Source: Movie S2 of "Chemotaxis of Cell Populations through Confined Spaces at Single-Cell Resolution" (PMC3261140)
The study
The authors build a PDMS microfluidic chamber in which parallel microchannels of different widths connect a cell-seeding channel to a channel carrying a chemoattractant (serum, FBS) gradient made without pumps, and use it to film cells in confined spaces.

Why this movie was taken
It is part of the description of how channel width affects cell shape and movement. Human osteosarcoma (HOS) cells, no drug treatment mentioned, are filmed live in transmitted light with no fluorescent marker. Left panel: 6 µm-wide channels; right panel: 3 µm-wide channels. Channels run vertically, are 10 µm high and nominally 200 µm long, with PDMS walls 50 µm wide between them. The seeding side is at the bottom, the chemoattractant side at the top. Average HOS cell diameter is 12 µm. The printed clock (h:min) runs from 00:00 to 04:10, about 10 min per frame. No scale bar. The surface coating (probably type I collagen) and FBS dose are not stated for this movie.

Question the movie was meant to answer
How do the cells behave at and within channels of these two widths over time, and what shapes do they take?

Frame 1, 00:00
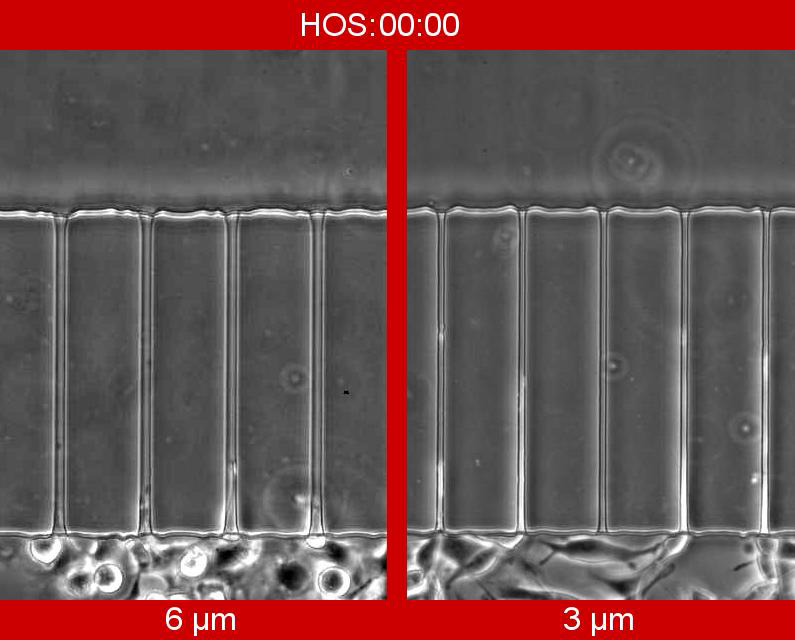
Human osteosarcoma cells are mesenchymal tumour cells that normally crawl by pushing out actin-rich protrusions, gripping the substrate through integrins and pulling the rear forward with actomyosin. Serum diffusing down the channels offers growth factors and lipids that probably bias protrusion toward the source. The channels are 10 µm high, so a cell about 12 µm across must narrow to half its diameter in the 6 µm channels and a quarter in the 3 µm ones. Cytoplasm deforms readily, but the nucleus, the largest and stiffest organelle, is the likely bottleneck. The experiment asks how that squeeze alters entry, shape and progress.

Invasion is already under way, so clock zero is not first contact. At the 6 µm channels, the seeding side is crowded with round, phase-bright cells, either poorly attached or dividing, among spread ones. Several entrances are occupied, and one cell reaches roughly 40 µm inside, tapering from its broad base at the mouth. At the 3 µm channels, the waiting cells are spread and spindle-shaped, and bright, thread-like cell material extends about halfway up several channels, while the middle one looks empty. Without a nuclear label, I cannot tell bodies from protrusions there. No cell has visibly emerged on the serum side.

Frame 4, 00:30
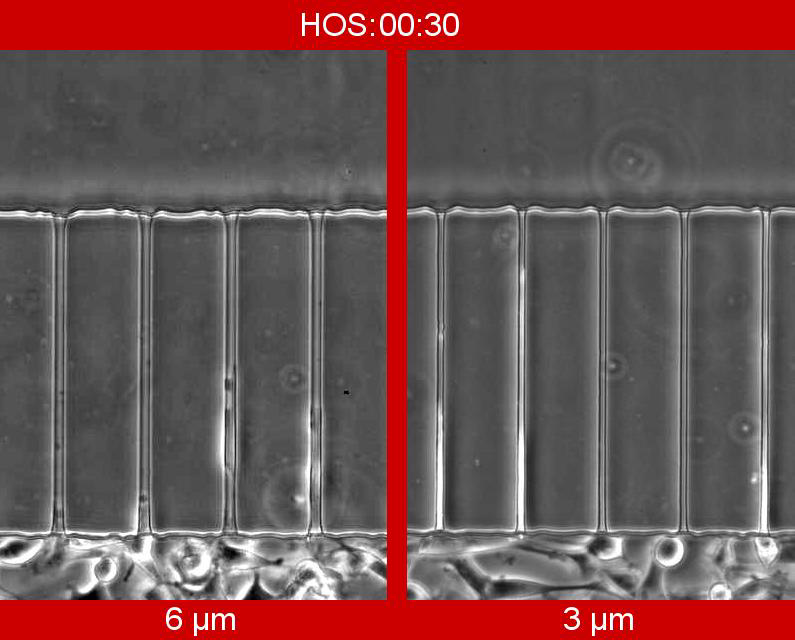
The two widths are now separating whole-body entry from probing. In a 6 µm channel, the leading cell pulls its body clear of the mouth: its front advances from about 45 to 100 µm inside, mostly in the last ten minutes, with a long, slim body and a thinning rear. Its neighbour, previously plugging the entrance, now reaches about 80 µm inside. Fast progress after slow entry suggests that deforming the nucleus and releasing rear adhesions are limiting, though neither is visible.

In the 3 µm channels, cells extend long threads but do not always commit. One front climbs from about 95 to 165 µm, still continuous with the mouth. In another, a faint thin process carries a small swelling to nearly 190 µm by 00:20, while the thick, bright part stays in the lowest 40 µm, so protrusion is already far ahead of bulk. A third thread, initially over 100 µm long, is mostly withdrawn within ten minutes, and a round cell then sits at the entrance. That one was therefore probably a protrusion whose body stayed outside; actomyosin contraction or pre-mitotic rounding could have withdrawn it.

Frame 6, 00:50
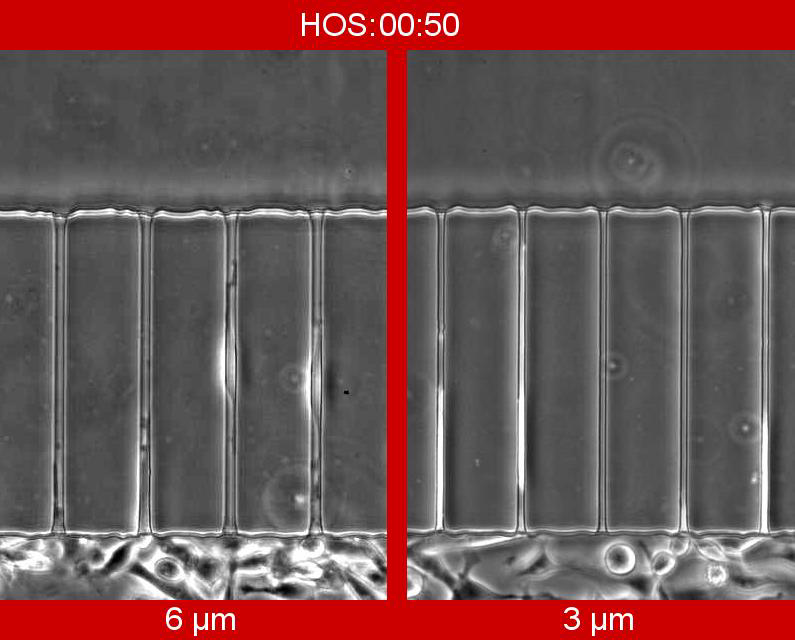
The cells already inside the 6 µm channels now crawl as elongated spindles, alternating front extension with body advance. In the leader, the thick body moves about 33 µm in the first ten minutes while the front gains only about 20 µm. The front then shoots ahead another 45 µm as a thin process, to about 170 µm inside, while the body slows. Actin-driven protrusion followed by actomyosin pulling on the bulky, probably nucleus-containing region would explain this. Its neighbour also clears the mouth, its swollen midsection reaching about 95 µm, and a third cell lengthens from 20 to 70 µm with its base still at the entrance. The halo exaggerates body width, so it does not show the walls bending.

In the 3 µm channels, cells advance less. The longest front gains only about 15 µm, but its thick lower portion starts leaving the mouth, suggesting that a body, not just a protrusion, has entered. A short new extension occupies a previously empty entrance.

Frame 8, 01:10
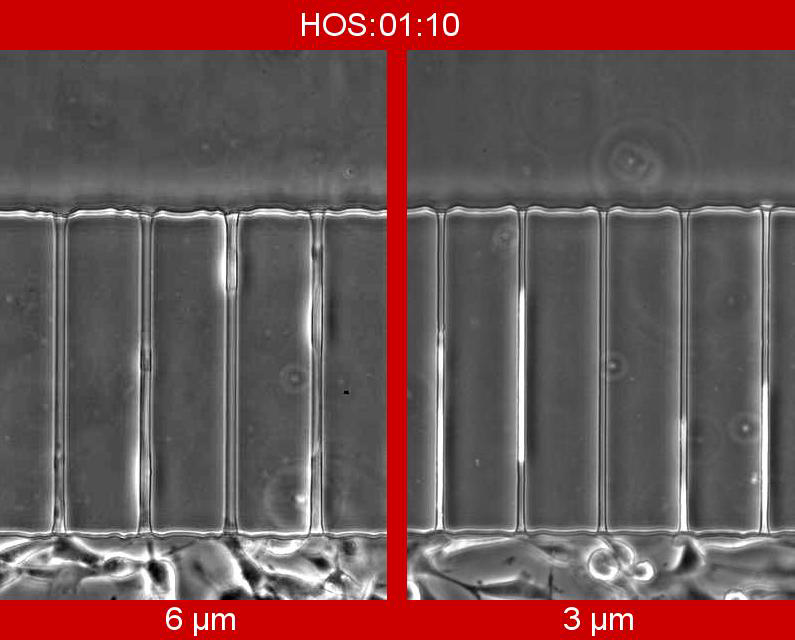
The leading cell in the 6 µm channels now makes its rear keep pace. The rear advances about 33 µm in each ten-minute step, to about 150 µm inside, while the front reaches the exit. The spindle therefore compacts into a blunt-backed body of about 50 µm, consistent with rear adhesions releasing under actomyosin contraction; it has not clearly emerged. Its neighbour's swollen body follows, from about 95 to 137 µm, and another cell enters behind it, so one channel can carry successive cells.

In the 3 µm channels, a protrusion reaches open space first: at 01:00 one cell pushes a small, faint ruffle past the exit, then shrinks it to a bright cap within ten minutes, while its thick part stays in the lowest 90 µm. Only its thin process has crossed. Another cell is now wholly inside, confirming body entry: its rear sits about 45 µm from the mouth. Its front nears the exit, then retracts to about 150 µm, leaving the channel ahead empty, probably because its grip failed. The cell still spans roughly 105 µm, as expected for a similar volume in half the width. Another cell extends to about 70 µm, its base still at the mouth.

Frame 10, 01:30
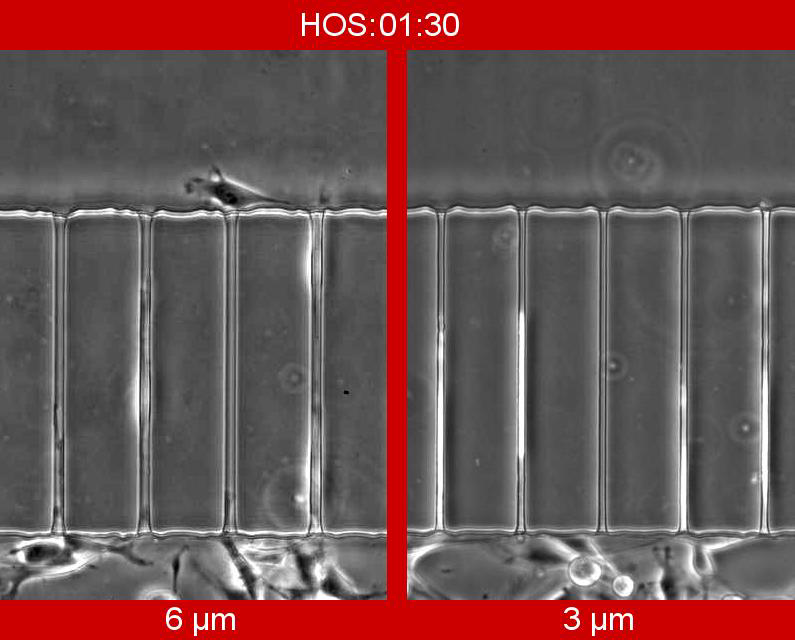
The leading 6 µm cell completes its transit and regains a spread, crawling shape. Its rear, about 150 µm inside at 01:10, is out ten minutes later, so it covered at least 50 µm, faster than its earlier 33 µm per step. Release from the walls probably lets actin protrusions grip open substrate and actomyosin pull the rear free. The cell first puts out several short protrusions, then draws into a spindle with a long process along the exit wall, so confinement has not visibly impaired its spreading. Its neighbour's body slows from about 137 to 170 µm, and faint material outside the exit is probably its front. In another channel, a body advances steadily from about 35 to 85 µm, while a cell probes the vacated channel.

In the 3 µm channels, the fully enclosed cell stalls: its rear ends near 45 µm again and its front slips back to about 140 µm. It is not stuck at the entrance, so wall drag or weak traction may limit it. Another front creeps from about 70 to 90 µm.

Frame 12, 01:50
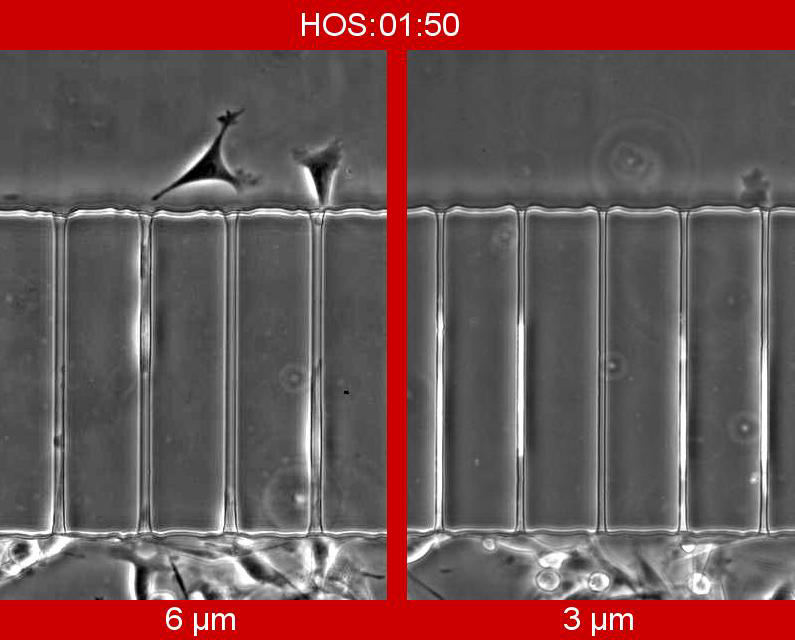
Exit from confinement now visibly begins with a protrusion. The second 6 µm cell spreads a ruffled edge outside the exit, then brings its body out as a wedge, with its tapered rear still at the opening; this supports reading the faint material at 01:30 as its front. Actin probably builds this fan on open substrate, giving adhesions from which actomyosin can pull the body free. The first cell crawls away from the exit wall, with several blunt protrusions giving way to three long extensions. Another 6 µm cell's body advances from about 85 to 108 to 124 µm, and the follower in the neighbour's channel reaches about 55 µm.

The 3 µm cell that probed the serum side at 01:00 tries again: a low ruffle along the exit wall at 01:40 becomes a broader, lobed one at 01:50. Its bright material, probably the cell body, lies mainly between about 25 and 110 µm, its thick rear just clear of the mouth. Repeated probing therefore precedes bulk transit, and the first failed attempt did not end it. Another 3 µm front accelerates from about 90 to roughly 130 µm, whereas the enclosed cell remains stalled, so width alone does not set progress.

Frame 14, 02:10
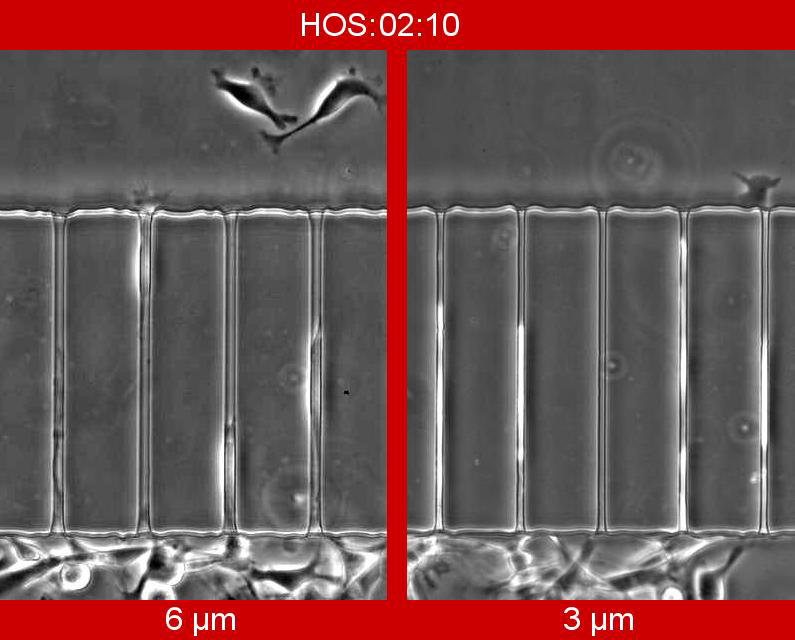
Open substrate lets the two emerged 6 µm cells rebuild multidirectional protrusions. The second frees its rear and becomes star-shaped, with process tips meeting or nearly meeting those of the first cell. Ten minutes later both are spindles with ruffled ends facing apart and tails close together, which could reflect contact inhibition of locomotion, though one encounter cannot establish it. Behind them, a body advances steadily from about 124 to 148 to 169 µm and fans ruffles outside before emerging. The follower's body reaches about 95 µm, and another cell enters the vacated channel, extending from about 25 to 68 µm.

In the 3 µm channels, the protruding cell turns its small ruffle into a long process, then a broader, horned fan. Its bright body now mainly occupies about 52–120 µm, its rear having thinned toward the mouth, so traction outside may be helping actomyosin draw the body upward. Another front surges from about 130 to 168 µm, then slows near 184, still continuous with the mouth. The enclosed cell stays stalled.

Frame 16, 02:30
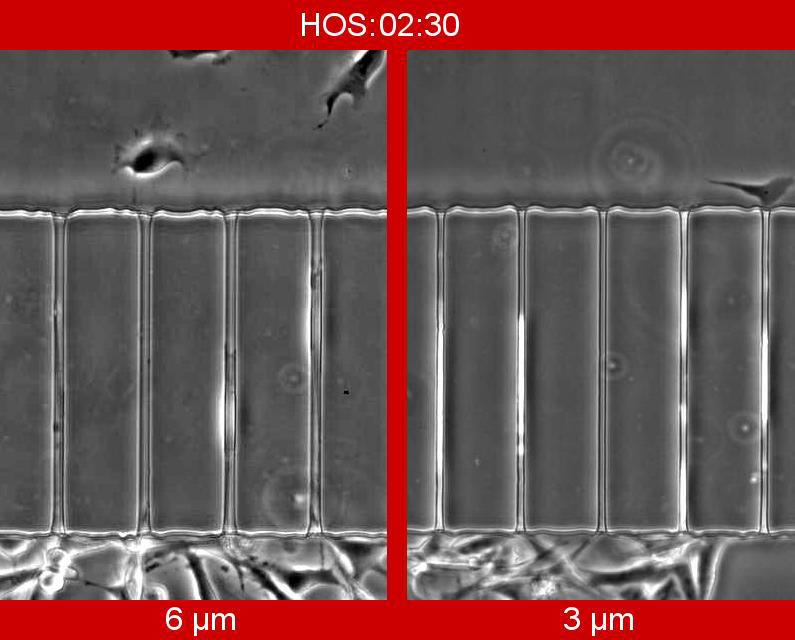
The 6 µm channels keep delivering whole cells. The third cell goes from ruffling at the exit to fully free in 20 minutes, ending about 30 µm beyond it with a ruffled fan facing away and a rounded body, as if its rear had recoiled on release. Behind it, bodies advance from about 95 to 128 µm and from about 37 to 73 µm, each led by a thin process. The two earlier emigrants separate and move deeper into the serum side, one retracting its long tail, which fits repulsion or serum attraction. At a crowded entrance, one round cell becomes two touching spheres, probably cytokinesis, though large blebs could look similar.

In the 3 µm channels, extension still outpaces body transport. The protrusion outside remodels from a horned fan into a wedge with a long process along the wall. Inside, the rear of its bright body climbs from about 55 to 69 µm while the front gains only about 7 µm, so the body compacts more than it moves. That fits contraction of the rear better than a pull from outside. Another front creeps to the exit; the enclosed cell remains stalled. A weakly anchored protrusion or high nuclear drag could explain the mismatch.

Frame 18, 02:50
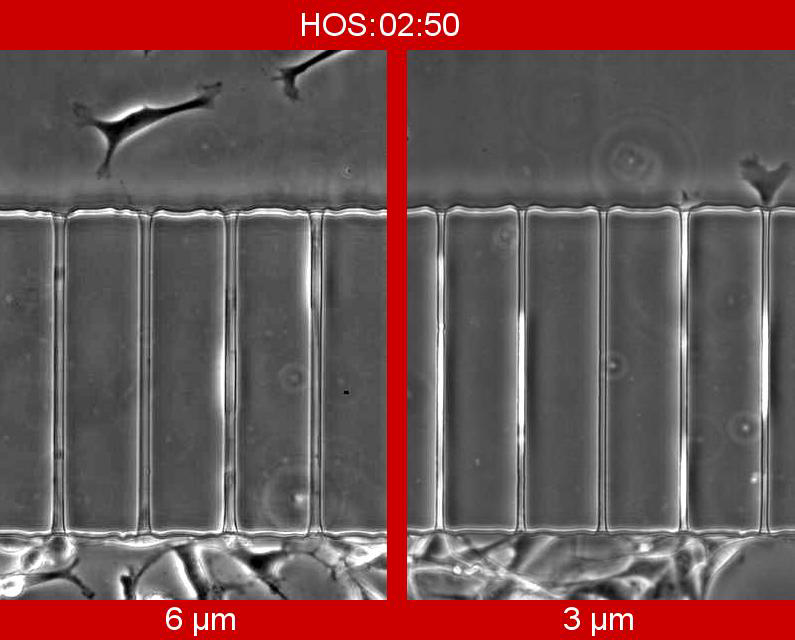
The most advanced 3 µm cell now stretches its body forward before its rear follows. The bright body's front advances from about 125 to 137 µm, while its rear gains only about 5 µm, to 74 µm; a thin, beaded strand still trails toward the mouth. Its protrusion outside collapses to a narrow strand, then regrows within ten minutes as a two-lobed fan. New traction outside may be pulling the body's front, but no sudden rear release is visible. In a second 3 µm cell, a thick swelling travels from about 117–150 µm to the exit, where a small ruffle appears, while other bulk stays in the lowest 50 µm. Cytoplasm probably moves in packets along the thread, although two cells in file could look similar. A third throws its front from about 140 to 170 µm. The enclosed cell stays stalled.

In the 6 µm channels, swollen bodies travel from about 128 to 162 µm and from 73 to 101 µm, at a fairly even pace. One neighbour behaves differently: a thin process with no swollen body behind it lengthens to about 165 µm, so protrusion can outrun bulk here too. The newest emigrant changes from rounded to a long, three-armed cell, so actin protrusion and adhesion recover within 20 minutes of leaving confinement.

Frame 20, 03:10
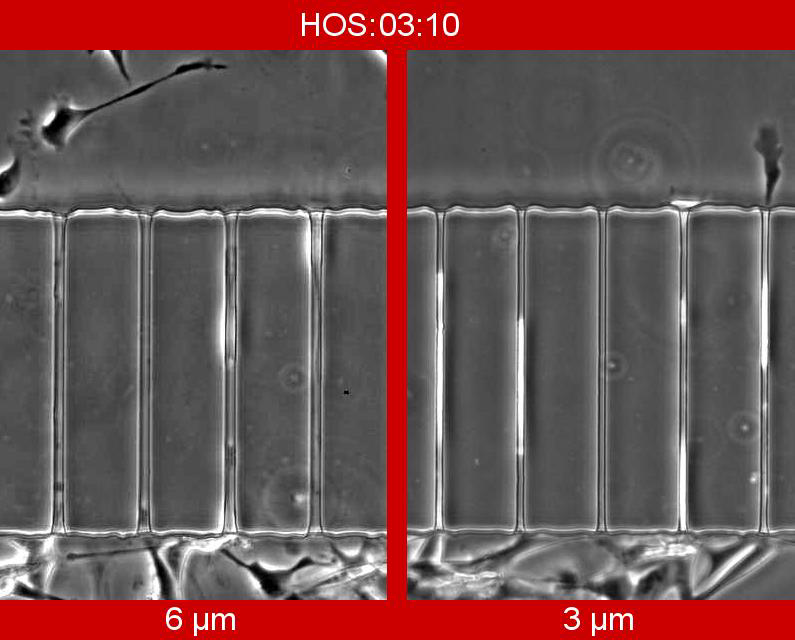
The lead 3 µm cell now brings its rear along: the bright body's rear advances from about 74 to 91 to 104 µm, against 33 µm per ten minutes in the fastest 6 µm cell inside a channel, and its front keeps pace. Its fan outside meanwhile lengthens into a ruffle-tipped column. Faint, beaded strands still trail behind, so the body speeds up without an obvious moment of detachment; actomyosin contraction and outside adhesion probably share the pull as rear grip weakens. A second 3 µm cell turns its small ruffle into a bright cap spread along the exit wall, as the swelling that had reached the exit drains away, while bright bulk stays in the lowest 55 µm. The enclosed cell remains stalled.

In the 6 µm channels, one body advances from about 100 to 125 µm, a follower lengthens behind it, and the uppermost body slows near the exit without emerging. The newest emigrant drops one arm and polarizes into a compact, ruffled head. Its head moves sideways while its tail tip stays put, stretching the cell beyond 100 µm, so rear adhesion can also limit movement in the open. This path shows no clear serum bias.

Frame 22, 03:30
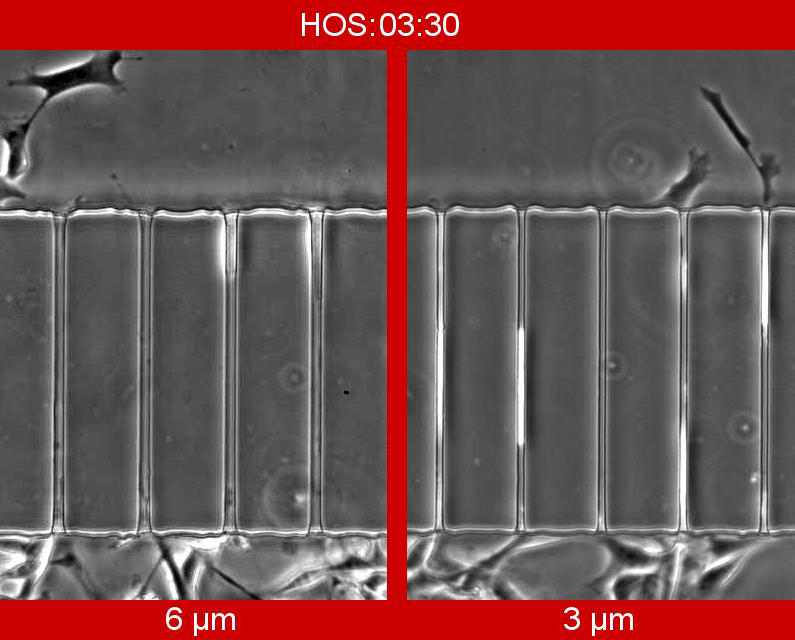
Protrusion and body transport are now clearly separate steps. In the 3 µm channels, the lead cell's outside process lengthens to about 85 µm, with a thick outer segment joined by a thin neck to a second ruffled lobe at the exit. The bright body's rear still advances only from about 104 to 114 to 129 µm. Cytoplasm probably flows out readily while the nucleus lags. The second cell's cap grows into a ruffled wedge and a small swelling moves up its thread from about 135 to 165 µm, but most of its bulk stays low in the channel. A third cell's blunt front, near 165 µm, thins into a strand filling the rest of the channel to the exit, while its thick part ends near 135 µm: the front gains reach by giving up bulk. The enclosed cell stays stalled.

In the 6 µm channels, one body's rear moves steadily from about 106 to 135 to 161 µm, while its follower withdraws from about 55 to 28 µm. The uppermost cell extends a ruffle outside, then retracts it, so exploration does not guarantee exit. In another channel, the thin process without a visible body reaches the exit and puts out a small ruffle. The stretched emigrant pulls in its tail and reverses its bulk away from the exit wall, becoming broader and multipolar; contact with a neighbour may have redirected it.

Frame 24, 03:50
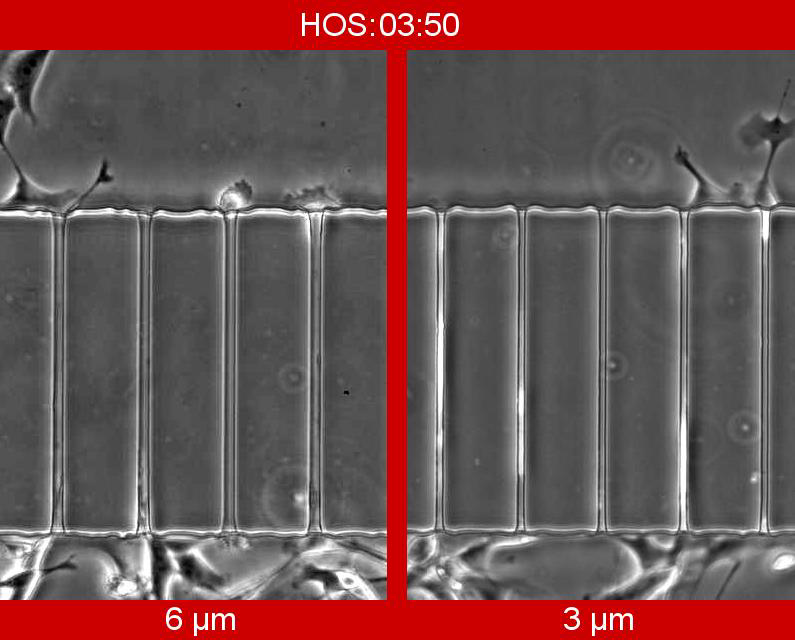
The lead 3 µm cell finally draws most of its body through the exit: the bright body's rear advances from about 129 to 140, then 184 µm. That last surge, about 44 µm in ten minutes, approaches the exit step of the 6 µm leader, at least 50 µm, so narrow confinement does not impose a fixed slow speed. Outside, the process broadens into a lobed head on a slender neck; its adhesion plus rear contraction probably sped the pull once drag fell. The enclosed cell ends its stall by collapsing rather than crawling: its front drops from about 128 to 90 µm and its rear from about 48 to 35 µm, its body turns dimmer, and faint material remains ahead where it had been. Loss of grip alone would not explain the dimming; loss of cell volume or integrity might. The second cell remodels its wedge into two processes, but its bulk stays low.

In the 6 µm channels, one waiting cell first sends out a small-tipped process, then emerges as a rounded, ruffled body within ten minutes. Its neighbour fans ruffles outside, its rear still inside. The thin process in a third channel forks outside and stretches to about 40 µm beyond the exit, with no swollen body behind it. Near the seeding side, one extension withdraws while another lengthens to about 50 µm.

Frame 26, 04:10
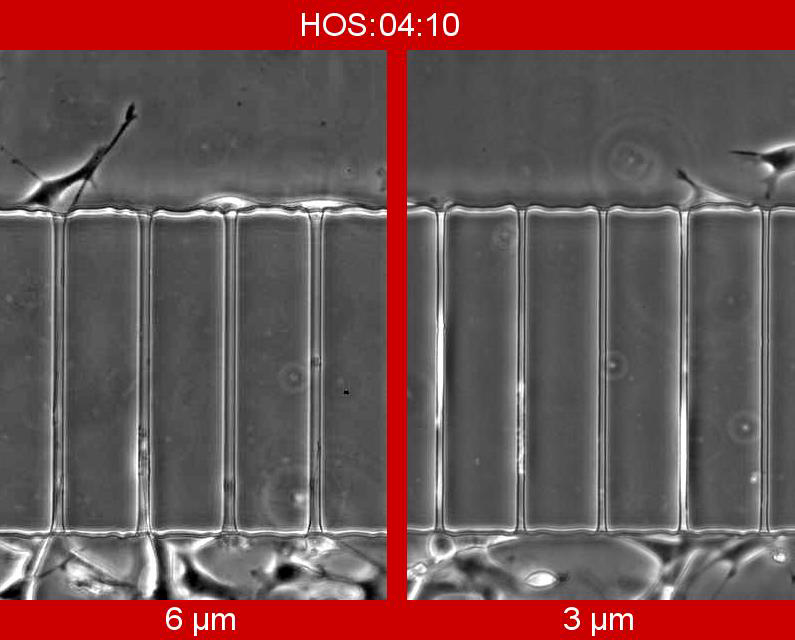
The lead 3 µm cell completes its transit: by 04:00 its channel is clear and the whole cell is outside with a compact body and long arms, and ten minutes later it has crawled sideways, still reaching back toward the exit. A 3 µm gap therefore slows body transport but does not prevent transit or recovery. The enclosed cell fares differently: its body turns beaded and stays so, without net travel. That suggests blebbing or fragmentation, probably a dying cell, though there is no death marker; its shortening at 03:50 may then have been early collapse. A third 3 µm cell now frees its thick rear from the mouth, near 75 µm, its thin front still reaching the exit. Another's outside wedge shrinks to a thin process while its bulk stays low, again separating protrusion from transport.

The last two 6 µm cells flatten along the exit wall, one with a short plug still in its channel mouth, so leaving does not oblige them to climb toward serum. The thin process from another 6 µm channel lengthens outside from about 40 to 75 µm, still rooted in its exit, while a separate cell crawls across it; its own body is not visible. Behind them, an extension reaches about 65 µm, so entry continues.

